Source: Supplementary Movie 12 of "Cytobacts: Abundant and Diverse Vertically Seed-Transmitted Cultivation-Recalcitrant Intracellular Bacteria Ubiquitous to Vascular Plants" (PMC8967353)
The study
The authors survey over 100 genera of field plants for bacteria inside shoot cells, using live bright-field microscopy of fresh tissue alongside culturing and sequencing. They sort plants by how easily moving micro-particles are seen.

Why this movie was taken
It is one example from the survey, probably petiole of okra (Abelmoschus esculentus). Tender tissue was surface-sterilised with hypochlorite, cut by hand into sections about 30-50 µm thick, rinsed and mounted in sterile filtered water, either unstained or with very dilute safranin (which was used here is not stated). There is no fluorescent marker or bacteria-specific label. Single panel, oil immersion, 1000×; no scale bar. The printed clock runs from 00:00:00 to 00:00:22, apparently seconds. The first and last frames show different views.

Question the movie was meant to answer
Are small particles visible inside or between the cells, and do any of them move?

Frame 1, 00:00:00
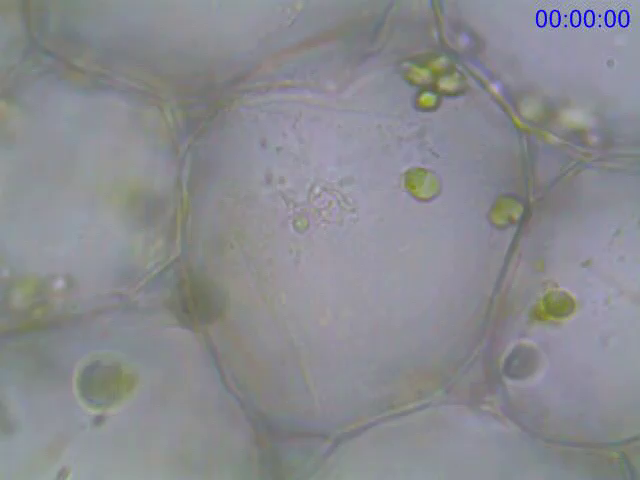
This is ground parenchyma, probably from an okra petiole: large, thin-walled cells that store water and help hold the organ up. In an intact cell of this kind, a central vacuole fills most of the volume and presses a thin layer of cytoplasm against the wall. That layer carries the nucleus, chloroplasts, mitochondria and oil bodies, and actin-myosin streaming can move them. Neighbouring cells meet at angular junctions, where walls separate into small air spaces that bacteria could also occupy.

The central cell looks largely clear, consistent with a big vacuole, and holds only a few chloroplasts, recognisable by their own chlorophyll. Several are rounded and one group is clumped near the wall. Round bodies in the adjacent cells, one with pigment at one side, may be swollen plastids or vesicles of cytoplasm. Rounding like this suggests that sectioning and mounting in water have stressed or opened some cells, though one frame cannot show whether they are alive.

A wrinkled, membrane-like patch lies beside a small round body, possibly a plastid, with tiny specks scattered nearby. The patch is probably disturbed cytoplasm. The specks could be bacteria, mitochondria, oil bodies or cell debris. The recording will test whether they move, and whether they jitter in place, drift together or travel independently.

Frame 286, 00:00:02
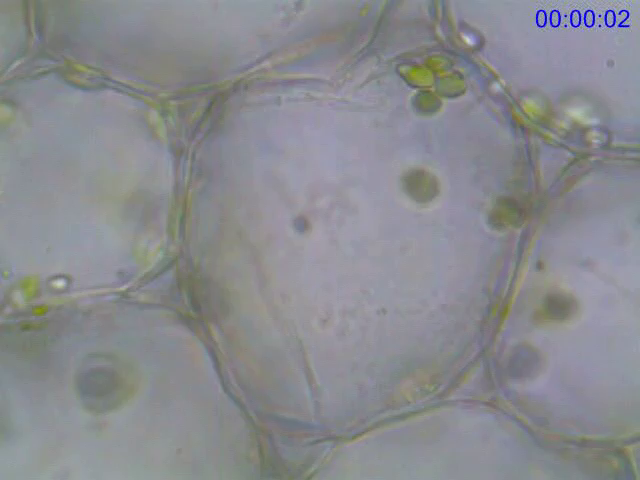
The organelles hold their places over these two seconds, so neither streaming nor swimming is evident. The clumped chloroplasts, the single ones and the small round body keep their positions relative to the walls. They change in brightness and sharpness because the focus moved to another depth, which also explains why the wrinkled patch and its specks fade.

The new depth brings out the layered build of the tissue. Chloroplasts and colourless, refractile spheres, perhaps oil bodies, starch-bearing plastids or vesicles, line the neighbouring cells' walls, as expected where a vacuole confines cytoplasm to the edge. The angular space at the right-hand junction shows no distinct particles here.

The clumped chloroplasts now look oval to lens-shaped. Since a normal disc-like chloroplast looks round face-on, my earlier reading of rounding as stress was too strong. Faint specks lower in the central cell may lie at another level; their identity and independent movement remain unresolved.

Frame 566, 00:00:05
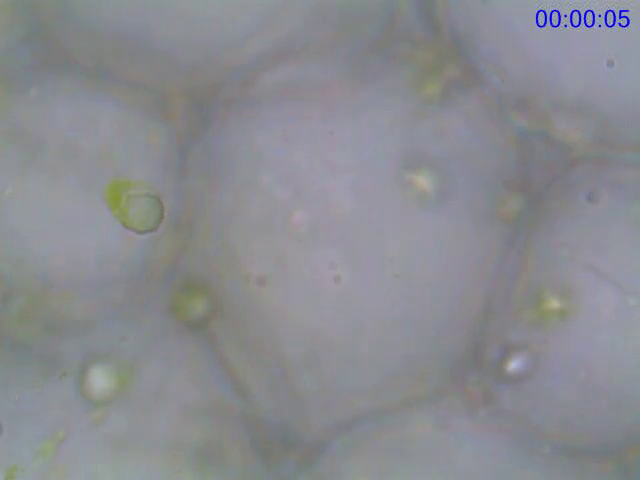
The plastids look partly osmotically swollen, probably because sectioning opened some cells and let mounting water in. As focus passes through the cell layer, a body in the left-hand cell resolves as a clear sphere with a chlorophyll-bearing cap, and the lower-left cell holds a similar one. A chloroplast whose stroma has ballooned, pushing the thylakoids aside, would look like this; a large starch grain or a cytoplasmic vesicle against a chloroplast could too. This revives the stress reading for these plastids, while others stay compact. Ragged pigmented scraps nearby may be burst chloroplasts.

The granular patch in the central cell sharpens in the same place, then fades, so it is a fixed layer at one depth, probably peripheral cytoplasm seen face-on. Its specks show no clear swimming or streaming. Other specks appear deeper in this cell, but changing focus prevents tracking them. The dot in the upper-right cell keeps its position and sharpness at every depth, so it is probably dirt in the optics, not a bacterium.

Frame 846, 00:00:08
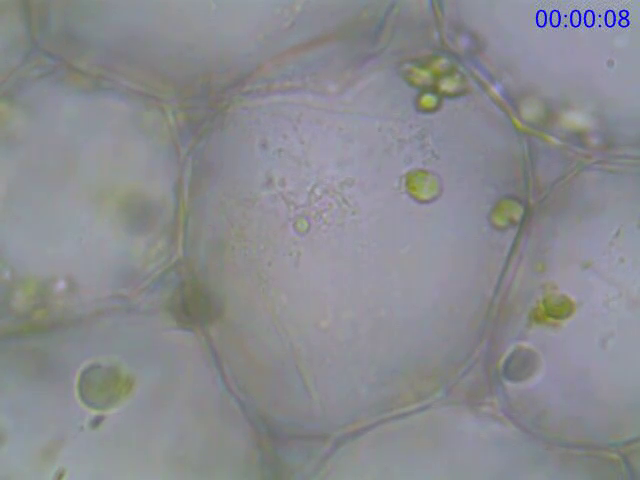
The small particles in the central cell seem to be held in place rather than free to swim or diffuse. Focus stays near their layer for about two seconds and holds almost still for the last second, so the patch I called wrinkled resolves into granules and short curved threads around the small pale body, with a second cluster above the single chloroplast. Both keep their arrangement: in the steady part the granules shift by no more than about 2% of a chloroplast's width, where a free micrometre-sized particle in water should wander visibly. They are probably embedded in cytoplasm or stuck to its membrane or the wall. Their size, well below a chloroplast's, fits mitochondria or bacteria, and stillness excludes neither.

The chloroplasts also stay put, giving no sign of streaming. One is notched beside the wall, and another carries a pale bar, perhaps starch or a gap between thylakoids. In the right-hand cell, pigmented scraps adhere to a rounded plastid, supporting local plastid damage, but no rupture occurs here. The angular air space still shows no distinct particles.

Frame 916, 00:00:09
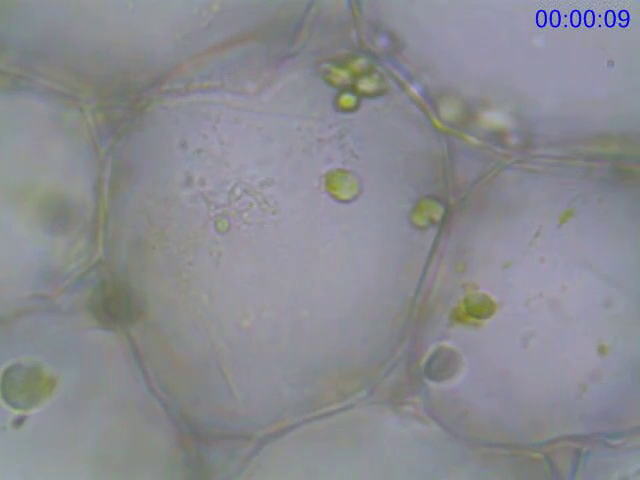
The contents of these cells are still not moving on their own. The whole tissue slides past as one when the slide is shifted: chloroplasts, granular patch and walls all travel the same distance, as do the pigmented plastid and specks of the right-hand cell. Streaming, swimming or free diffusion would have changed their spacing, and none does. The dot in the upper-right cell stays behind, which confirms that it is dirt in the optics.

The shift exposes more of the right-hand cell, where small, irregular pigmented pieces lie among colourless specks. Their chlorophyll-like tint makes bacteria unlikely for these pieces. They are probably fragments of broken chloroplasts, which fits the damaged plastid beside them, though small plastids seen edge-on are possible. The colourless specks could be cytoplasmic remnants, mitochondria or bacteria. Because even these scattered bits hold still, they probably adhere to remaining cytoplasm or the wall, but a second is too short to exclude slow movement.

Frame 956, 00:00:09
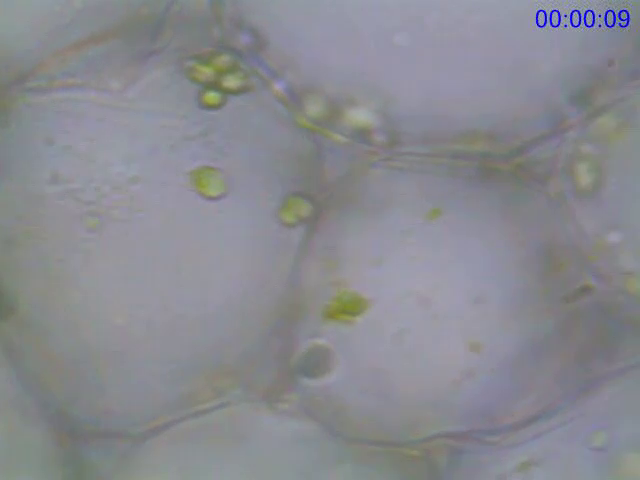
The cell contents still show no movement of their own in this fraction of a second. The slide is moved again, and the clumped chloroplasts, granular patch, colourless sphere and pigmented scraps keep their spacing as they travel with the walls.

The granules and fine specks smear out at the very end, but only along the direction of travel, so this is motion blur: nothing disperses, and it says nothing about the depth at which the pigmented scraps lie against the rounded plastid.

The far side of the right-hand cell and the next cell along now come into view, the latter with a plastid near the shared wall whose pale centre could be starch. On the right-hand cell's side of that wall lies a short, dark, rod-like body. It is about as long as a chloroplast is wide, which is large for a typical bacterium, so a chloroplast seen edge-on, a fragment of one, a crystal or debris is likelier. It has been visible too briefly to test for movement.

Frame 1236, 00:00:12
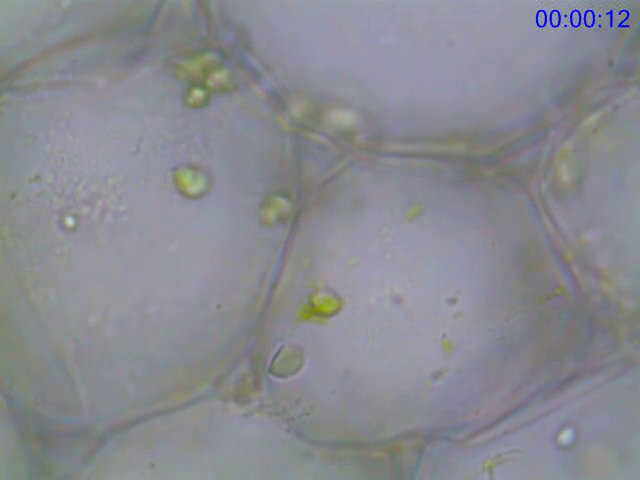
The cell contents stay anchored as focus passes through the tissue and back: chloroplasts, granules and pigmented scraps keep their spacing, with no clear streaming or swimming. The specks in the right-hand cell appear and fade at different depths yet return in the same places, so they probably adhere to cytoplasm or wall on its curved surface. Fine jitter remains untested.

In the central cell, the small round body switches from dark to bright as focus changes, but so does the single chloroplast beside it. The switch therefore shows only that the body is dense. Because it also carries a chlorophyll-like tint when in focus, a small plastid remains the best reading. A similar tinted body in the lower-right cell behaves the same way.

The right-hand cell's "sphere" shows a flattened, angular side, so a starch grain, crystal or vesicle pressed against the wall is possible. Granules also come into focus near its lower wall; they could be cytoplasm, debris or bacteria. The dark rod beside the far wall now carries a chlorophyll-like tint and looks beaded, which supports a chloroplast fragment.

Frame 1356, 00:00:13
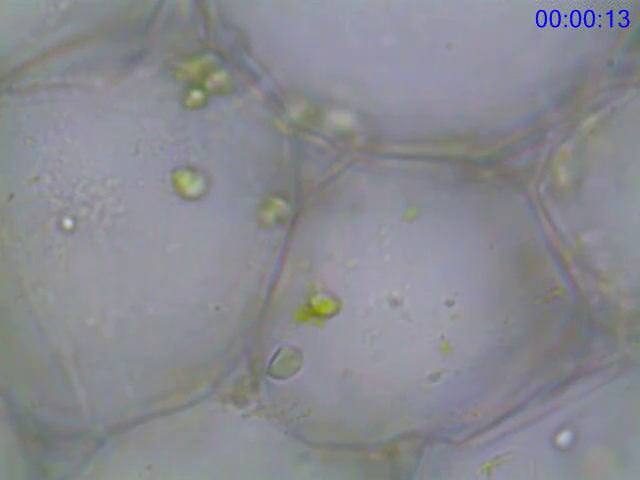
The small particles are still held in place, and this is a second good test because focus stays nearly steady for about a second. In the right-hand cell, the dark specks, the dot beside a pigmented scrap and the angular body keep their spacing; the distinct specks shift by only about 2% of a chloroplast's width relative to one another. The granules in the cell with clumped chloroplasts also keep their pattern. The slight displacement at the end is shared by tissue and particles, so it is slide movement.

A free, bacterium-sized particle in water would typically diffuse about its own width in a second. No such wandering is evident here, and the earlier steady view of the granules agrees, which weakens the possibility I left open of visible Brownian jitter, though much smaller tremors could escape detection. The particles are probably stuck to wall or membrane, or caught in remaining cytoplasm. Attached or non-motile bacteria would look just as still, so identity remains open. The chloroplasts' stillness also gives no evidence of streaming, but living cytoplasm can pause, so it does not prove death.

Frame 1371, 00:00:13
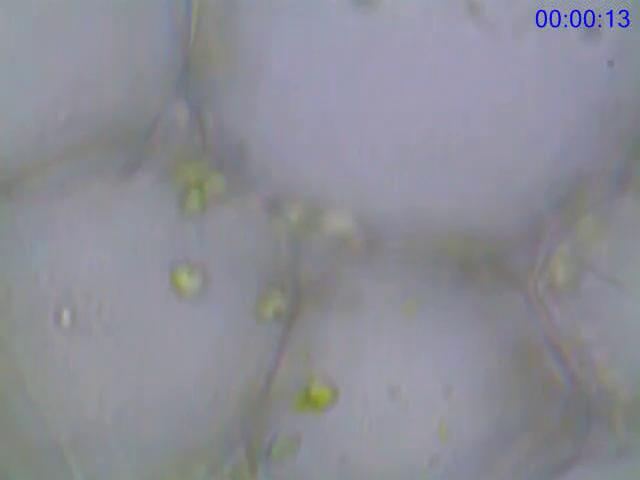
The cell contents remain anchored while the tissue is carried quickly across the field. Chloroplasts, the small round body, the pigmented scraps and the angular body all travel with their walls, so there is no sign of streaming or swimming. Their spacing closes slightly along the direction of travel, but the change grades smoothly across all the cells. It is therefore probably a camera effect of the fast movement, not cell shrinkage.

The granular patch and finest specks fade, and the round body looks elongated. Motion smear probably explains much of this, because walls lying across the direction of travel blur while those along it stay visible; a focus change may add to it. The particles' disappearance is therefore no evidence that they dispersed, and this interval cannot test for jitter.

The movement brings more of the upper cell into view. It looks largely clear, as a big vacuole would, with a few dark, blurred bodies that could be plastids or debris. The angular wall junction above the clumped chloroplasts is also exposed, but it shows no distinct particles.

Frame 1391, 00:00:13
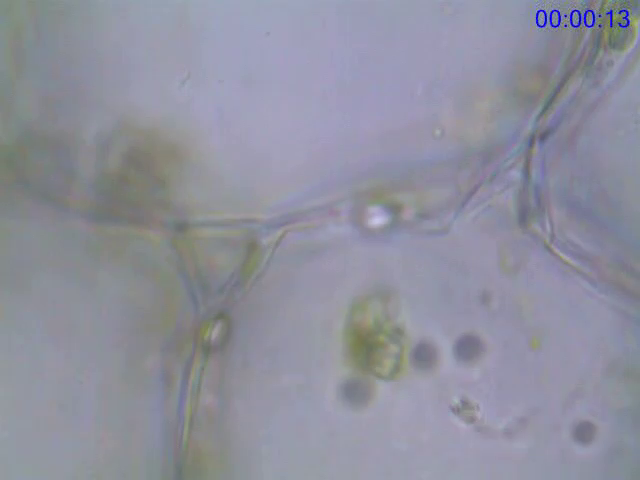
The newly exposed cell also holds its contents in fixed places. Its chlorophyll-bearing mass, dark spheres and granular clump travel together with the walls as the slide moves, so nothing here streams or swims. The mass is probably several chloroplasts gathered together, perhaps around a nucleus, or one damaged aggregate. The spheres lack an obvious chlorophyll tint, so oil droplets, starch grains or vesicles are likelier than the plastids I suggested for the blurred bodies here; they look too large for typical bacteria.

The clump and its trailing row of granules keep their shape whenever motion blur eases. They could be a remnant cytoplasmic strand, attached debris or a bacterial aggregate.

The walls separate into a clear triangular space, probably an air space, with no distinct free particles. A chloroplast probably lies edge-on along one side. The bright body near the next wall, edged by pigment, could be starch within a plastid, but oil or a crystal remains possible.

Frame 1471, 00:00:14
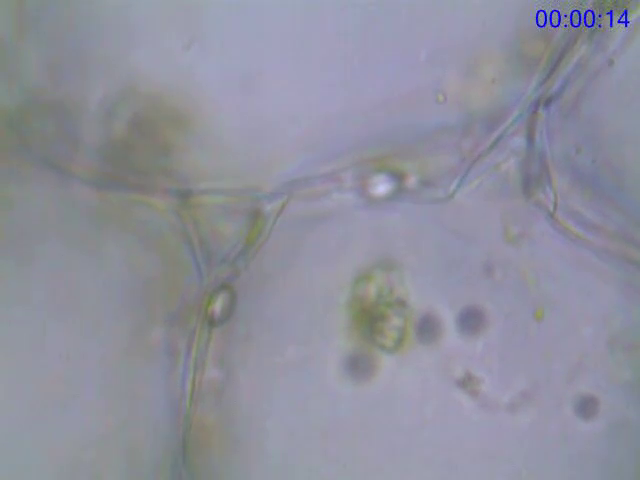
The newly exposed cell's contents remain anchored, and here they get a second near-steady test. For most of the interval, the dark spheres, granular clump and tiny pigmented body in the lower cell hold the same positions relative to the walls. Then the slide moves and carries them along together. Free bacterium-sized particles in a watery vacuole would probably have wandered visibly, so these are more likely held by remaining cytoplasm or stuck to membrane or wall. Non-motile, attached bacteria are not excluded.

A small focus change makes pale compartments within the chlorophyll-bearing mass more distinct, each edged by pigment. This favours several clustered chloroplasts, perhaps containing starch, over a shapeless damaged aggregate. A faint thread appears to reach the tiny pigmented body; it could be a thin cytoplasmic strand holding a chloroplast fragment. The rimmed body below the triangular air space shows a clear centre, so starch, a vesicle or a crystal is possible. The air space still contains no distinct moving particles.

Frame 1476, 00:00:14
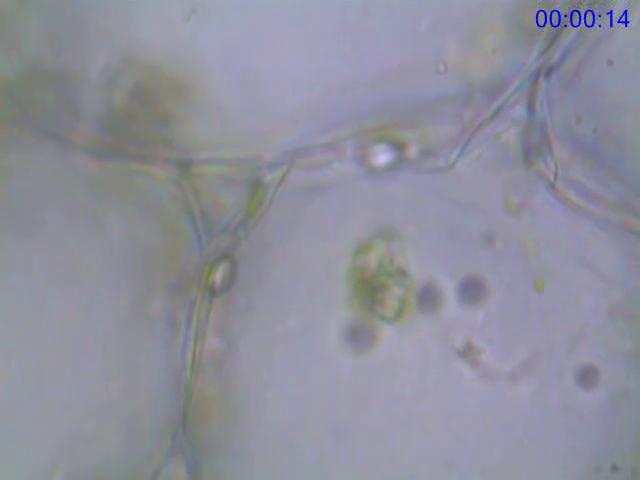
The lower cell's contents are still anchored, and nothing streams or swims. The slide shifts a short way, and the chloroplast cluster, dark spheres, granular clump with its curved tail and tiny pigmented body all travel the same distance as the walls. Even the smallest dots near the upper wall keep pace with the tissue, so they are probably attached to it, whereas the dot in the upper-right cell again stays behind as dirt in the optics. The interval is too short to add a real test for jitter.

The four dark spheres are similar in size and evenly dense, which fits droplets of one material, probably oil, though vesicles remain possible.

The fork in the shared wall that re-enters below the rimmed body is the junction seen above the clumped chloroplasts as the slide passed. The lower cell is therefore the direct neighbour of the first cell, across that cell's upper wall. Two small dark specks also return at the lower cell's far edge. Their size could fit bacteria or debris, and their movement is still untested.

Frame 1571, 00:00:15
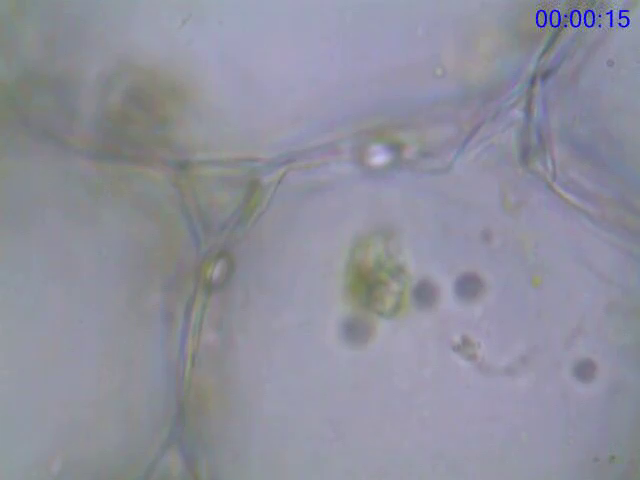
The lower cell's contents stay anchored through another near-steady hold of about 0.6 s. The slide shifts, rests, then shifts back, and the chloroplast cluster, four dark spheres and granular clump hold their places relative to the walls throughout. The two specks at the cell's far edge, untested until now, also keep their spacing and show no visible wandering. They are probably stuck to wall or remaining cytoplasm. Attached bacteria or debris would both look this still.

The shift brings the forked wall below the rimmed body fully into view, and it encloses a small triangular space, probably an air space, that holds no distinct particles. The chlorophyll-bearing material just below it is the top of the first cell's clumped chloroplasts, still against their wall after the slide has been moved away and back.

A slight focus change at the end resolves the clump into pale, dark-edged granules and sharpens the spheres. Faint curved threads near the outermost sphere could be cytoplasmic strands or membrane folds, which would help explain why particles here do not drift.

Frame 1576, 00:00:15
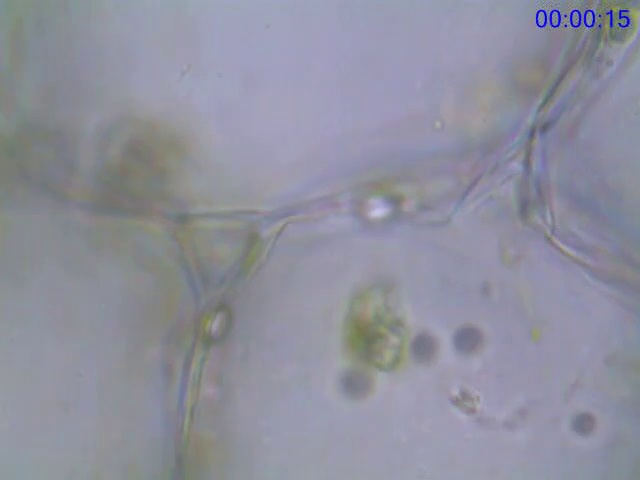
The contents of both cells remain anchored while the slide is moved again, so nothing here streams or swims. The chloroplast cluster, four dark spheres, granular clump and tiny pigmented body travel with the walls and end in essentially the same arrangement. A pair of faint specks and a small bright dot in the otherwise clear upper cell also keep pace with the tissue. They probably lie on membrane or wall above or below the vacuole, but the interval is too brief to test for jitter.

The clump blurs during the movement, then returns as angular, pale pieces. Small crystals become possible besides cytoplasmic remnants, debris or attached bacteria.

The walls at the right-hand corner part around a narrow wedge, probably another air space, which holds no distinct particles. Beyond it, a rounded chlorophyll-bearing body enters beside the wall, probably a chloroplast; its darker middle could be starch or simply its depth relative to focus.

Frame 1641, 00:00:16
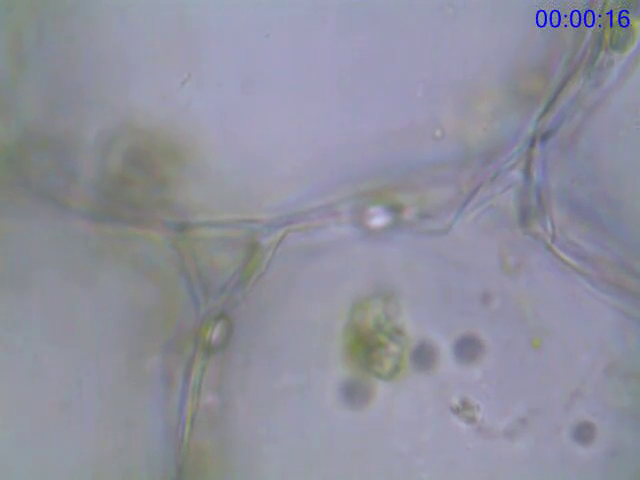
The lower cell's contents stay anchored through another slow test of well over half a second, with no streaming or swimming. The tissue drifts steadily as one piece, and the chloroplast cluster, dark spheres, granular clump and tiny pigmented body all shift by about the same small distance as the walls. A small grey dot above the spheres, near bacterial size but perhaps a smaller oil droplet or an out-of-focus particle, also keeps its place among them. Something probably holds it, such as remaining cytoplasm, membrane or wall.

The clump again looks like a cluster of rounded granules, so its angular look, which made me suggest crystals, was probably a passing effect of blur and focus; cytoplasmic remnants, debris or attached bacteria remain open.

The pair of specks in the upper cell now reads more like one short, slanted rod. It travels with the tissue without turning or wandering, so it could be an attached bacterium, a membrane fold or debris. The triangular air space still shows no distinct particles.

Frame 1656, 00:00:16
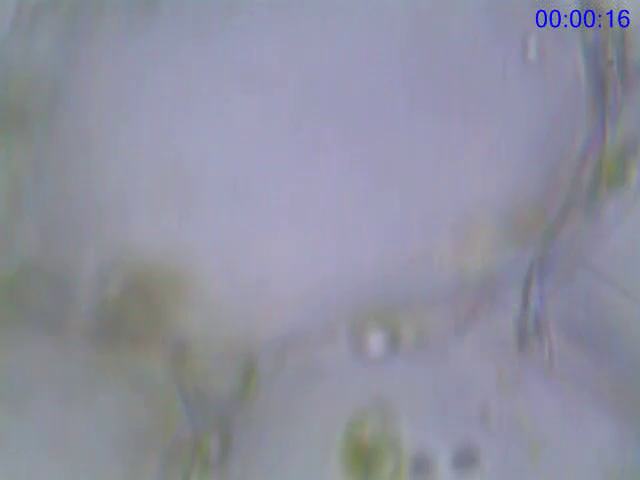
The contents of both cells remain anchored as the tissue is pushed across the field in two quick steps with a brief rest between. The chloroplast cluster, dark spheres and rimmed body keep their places relative to the walls, so nothing streams or swims. The slanted rod in the upper cell vanishes in motion blur, then returns during the rest at the same angle and distance from the wall. That supports attachment to membrane or wall, but an attached bacterium, a membrane fold and debris remain equally open.

The chlorophyll-bearing mass in the upper cell's lower corner stays hazy even when the nearby walls sharpen. It is probably a group of chloroplasts in the peripheral cytoplasm at another depth, where the cell surface curves away. Beyond the right-hand corner, the chloroplast with the darker middle has a dark, rounded neighbour, possibly another plastid or an oil droplet. A short pale streak enters the upper cell; motion may have stretched a bright granule, so its shape cannot identify it.

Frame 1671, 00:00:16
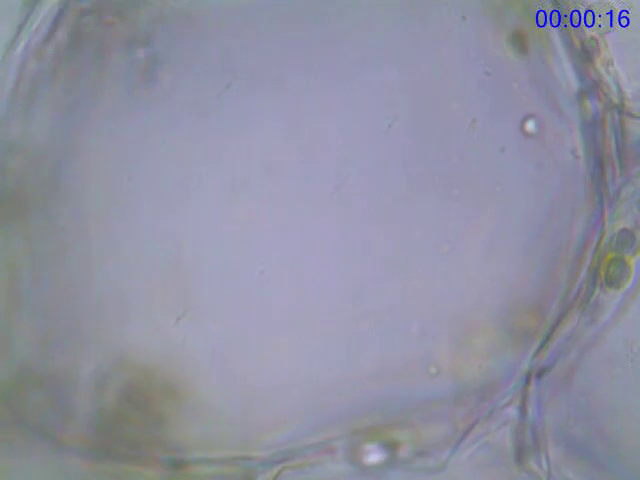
The upper cell's contents remain anchored: the slide jumps, rests briefly and moves again, while the specks, slanted rod and chloroplast masses travel with the walls. Nothing streams or swims, but the rest is too short to test for jitter.

The pale streak resolves into a round, bright body with a dark rim, so motion had indeed stretched it. It is probably an oil droplet, starch grain or vesicle, large for a typical bacterium. Finer specks are scattered across the clear face of the cell, probably in the thin cytoplasm or on the wall above or below the vacuole. Several are short and slant the same way as the rod, which makes membrane folds or wall texture somewhat likelier, though aligned, attached bacteria are not excluded.

Beyond the right-hand wall, one plastid has a thin chlorophyll-bearing rim around a darker centre, as if starch or a swollen stroma had displaced its thylakoids. Its greyer neighbour has little chlorophyll tint, so its identity stays open.

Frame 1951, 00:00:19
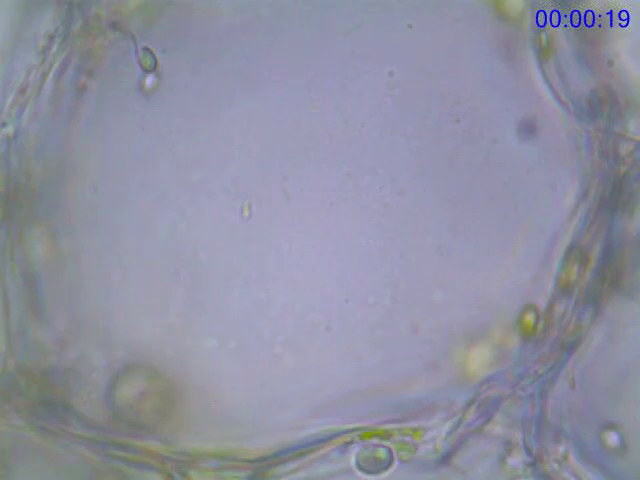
The upper cell's contents remain anchored while focus passes through its depth, with no streaming or swimming. Slanted rods and fine specks fade as other specks appear, so the particles probably lie on different levels of the cell's surface. Those still visible keep their places, including a small, pale rod-like body near the middle of the cell; a bacterium, plastid fragment or crystal would all fit.

The bright round body turns dark without shifting, as does a smaller one near the lower-right corner. This favours dense droplets or grains, oil or starch, over watery vesicles, though chloroplasts change in the same way. A chloroplast sharpens beside that corner. Near the opposite upper wall, an oval body with a paler one against it hangs from a thin thread, probably a cytoplasmic strand tethering a plastid or droplet.

The hazy lower-corner mass resolves into one large, rounded, granular body, between one and a half and two chloroplasts wide. It keeps a weak chlorophyll-like tint, strongest around its edge, so a nucleus alone is unlikely. Chloroplasts gathered around a nucleus or vesicle, or one greatly swollen plastid, fit better.

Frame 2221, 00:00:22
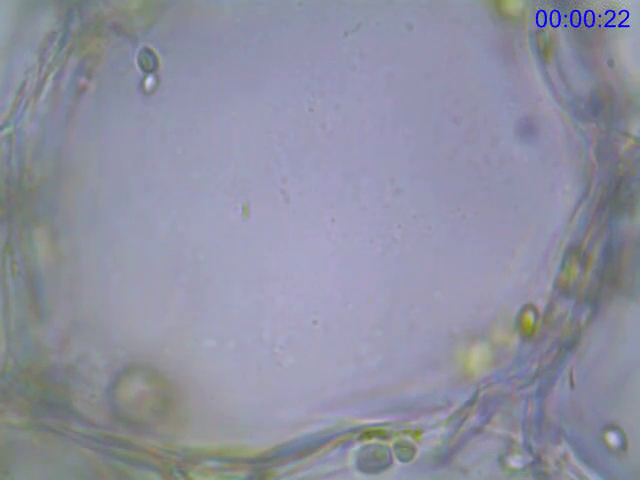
The upper cell gives the longest near-steady test so far. After a small initial focus change, about two seconds pass with no evident streaming or swimming. The large granular body, the chloroplast beside the wall and the oval pair keep their places. More specks come into focus across the cell's face, and the more distinct ones stay put, so they probably adhere to thin cytoplasm or wall. The faintest flicker too much to follow, leaving small jitter possible.

The rod-like body mid-cell shows a chlorophyll-like tint, favouring a plastid fragment over a bacterium. Below the shared wall, a second, smaller sphere sharpens beside the first, both under chlorophyll-bearing material. They may be oil droplets, starch or vesicles. The oval body's thread fades with focus, so its tethering remains a guess.

Overall, the movie shows small particles inside cells but no clear independent movement. Attached, non-motile bacteria remain possible, yet stillness and shape cannot separate them from organelles or debris.

